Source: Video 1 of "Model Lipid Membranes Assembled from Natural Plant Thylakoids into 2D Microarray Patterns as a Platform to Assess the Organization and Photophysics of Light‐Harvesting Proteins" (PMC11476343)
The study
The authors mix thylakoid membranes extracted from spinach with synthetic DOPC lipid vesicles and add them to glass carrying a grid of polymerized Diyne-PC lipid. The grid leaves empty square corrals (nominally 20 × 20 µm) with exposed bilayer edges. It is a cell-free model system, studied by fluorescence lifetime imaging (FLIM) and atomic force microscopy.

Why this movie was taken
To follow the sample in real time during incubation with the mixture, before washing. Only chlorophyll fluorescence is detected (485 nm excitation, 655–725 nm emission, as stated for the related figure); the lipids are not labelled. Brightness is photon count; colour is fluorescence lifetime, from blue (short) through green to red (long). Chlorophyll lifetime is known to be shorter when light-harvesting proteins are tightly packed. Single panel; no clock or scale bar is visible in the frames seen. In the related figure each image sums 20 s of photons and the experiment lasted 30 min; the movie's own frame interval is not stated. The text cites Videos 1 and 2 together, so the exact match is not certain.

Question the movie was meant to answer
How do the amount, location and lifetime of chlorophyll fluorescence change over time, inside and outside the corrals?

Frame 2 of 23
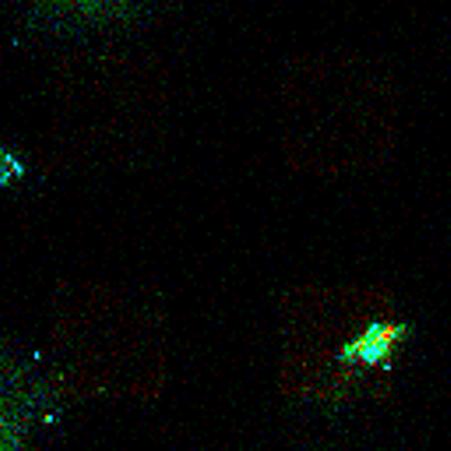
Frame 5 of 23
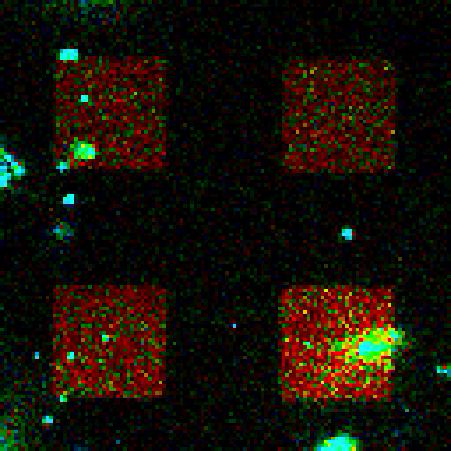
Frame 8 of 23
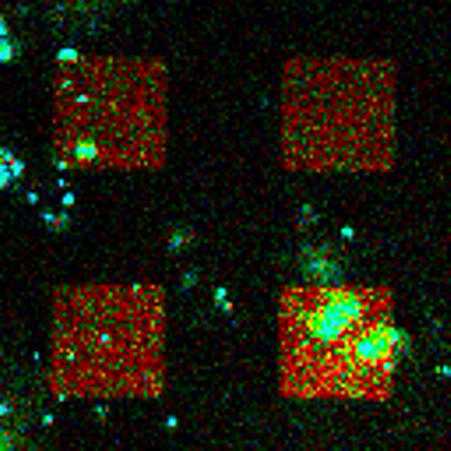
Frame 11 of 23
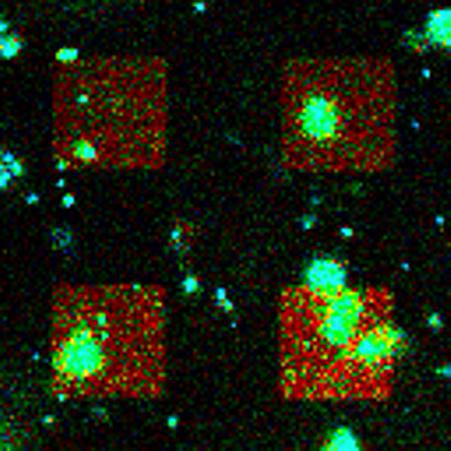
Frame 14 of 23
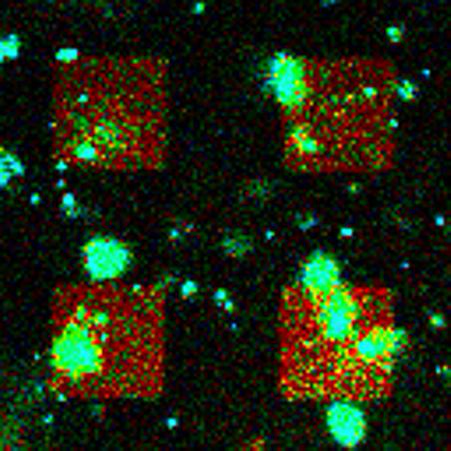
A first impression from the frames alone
The fragment that seems to feed its corral is pinned across an exposed bilayer edge and is already mixed in lifetime at frame 2. Seen: at frame 2 this fragment contains intermediate and long-lived patches toward the corral's edge while the corral is still almost empty, so overlap with a filled membrane cannot explain them. It remains across the same edge to the end, while many later bodies slide away. Its corral gains the largest signal. Inference: partial fusion with the polymer's exposed bilayer edge may both anchor it and open an exit for protein. This makes the contact site a possible cause of release, distinct from early timing. Low photon counts and native variation within the fragment are alternatives.

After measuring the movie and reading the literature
Early thylakoid fragment feeds its corral; edge-pinning unsupported
A large piece of spinach membrane that settles early on a corral contains both short- and long-lived chlorophyll signal and appears to supply its corral, as the authors already propose, but nothing in the two movies shows that touching the corral's edge holds it or opens it.

The test the edge claim most needs cannot be run: no early fragment in either movie lies away from an edge, and there are no decays or bleaching data. The tests that could be run mostly went against it.

What is seen, in one fragment, is real. At frame 2 it has a core near 1.7 ns and a patch near 3.3 ns. Shuffling its pixels never gives that contrast in 2000 trials, and its nearly empty corral adds too little by overlap. Its core then stays within about half a pixel from frame 5. Its corral is the brightest of four from frame 2, with signal falling away from the fragment and a corral-like lifetime. Video 2 repeats the feeding: 2 of 2 discrete early fragments sit on corrals that outshine measurable neighbours, with a gradient in both.

Against simple feeding, the lower-left corral is 1.3 times the upper two with no large resident fragment, corrals vary in Figure S4, and the excess stops growing by frame 5.

The edge explanation is weaker. The fragment is 98% inside. Its long-lived band lies 1-2 um inside; the edge column returns to 2.2 ns, on three pixels only. In Video 2 the edge zone is no longer lived than the interior. Four of four tracked late bodies that overlap an edge shift by 9-38 pixels, whereas one wholly inside shifts by 1.9; some tracks merge, and late bodies meet a finished bilayer, so an early anchor survives. Small bodies on polymer are equally fixed. One long-lived object lies over intact polymer, though it may be a loose sheet. In favour of the edge, one late edge-touching body is more mixed than the other off-corral bodies, but overlap predicts that too.

The better account, inferred and not shown, is the authors': extracts landing on nascent bilayer are reservoirs from which protein spreads sideways. Figure 4a shows this fragment. Figure 4e shows another over a corral corner, with a cartoon of a stack overlapping a bilayer end. Text and S7 already require the accessible edge plus developing bilayer; S8 shows lipid filling before protein. Bilayer edges that rupture native vesicles are cited in PMC5680215.

What is left as new is the mixed lifetime of a single fragment before its corral fills. It may be native heterogeneity or a partly unpacked layer; these movies cannot say which.

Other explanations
(a) Edge fusion anchors and opens the fragment (first reader), ~0.12. For: 2 of 2 discrete early feeders, the giant and the Fig 4e fragment all reach an edge; the source says accessible edges are needed; one late edge-touching body is more mixed than off-corral bodies (0.35), and edge-crossing tracks have SD 0.19-0.30 against 0.18 in the one polymer track, though overlap with filled corral predicts this too. Against: long lifetime is not at the edge; Video 2 edge zone 2.16, interior 2.29, outside 2.02 ns; 4 of 4 tracked late large bodies that overlap an edge shift by 9-38 px, so contact at late times is not sufficient to pin; one large late body fully inside a corral shifts only 1.9 px, so it is not necessary. Late bodies meet a finished bilayer, so an early-only anchor is not excluded.
(b) Patch is native heterogeneity or a second attached membrane, ~0.5 (compatible with the best explanation). For: a large 4.1-4.5 ns object over intact polymer, frames 14-23 (1 object; it may be a loose sheet and is not compact). Against: nearly all compact off-corral bodies are uniform; paper's extracts are narrow, FWHM 0.15 ns; no Video 2 off-corral part exceeds 3 ns.
(c) Overlap with a filled corral: too small at frame 2, but fits later drift of the core to 2.1-2.5 ns.
(d) Photon noise/display: rejected for the main contrast; absolute values remain approximate.
(e) Ordinary corral-to-corral variation, ~0.2: fits BL; does not predict a gradient centred on the fragment.

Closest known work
Nearest, opened: PMC11476343 (source) - same fragment and reservoir mechanism, edge named as necessary. Left as new: only the single-fragment lifetime mixture at frame 2; no new mechanism. PMC5680215 (opened at passages): cites use of a high-energy bilayer edge (its ref 15, Simonsson 2011, not opened) and of synthetic vesicles to rupture native vesicles; same principle, other membranes, no lifetime. PMC5013322 and PMC9097520 (openings only): native-protein bilayers from outer membrane vesicles; giant-vesicle patches; neither compared in detail.

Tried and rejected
Photon noise for the mixed lifetime (shuffle); overlap as its main cause at frame 2; lifetime peak at the edge (not found); repeat of the edge pattern in Video 2 (absent); edge contact as sufficient for pinning of late bodies (4 of 4 shifted; some of these tracks involve merging bodies); optical halo for corral excess (lifetime wrong). Corrected from the first draft: the mixed off-corral body at frame 19 touches the upper-right corral edge, and counts for the rival. Not possible: decay fits, bleaching, early central fragments.

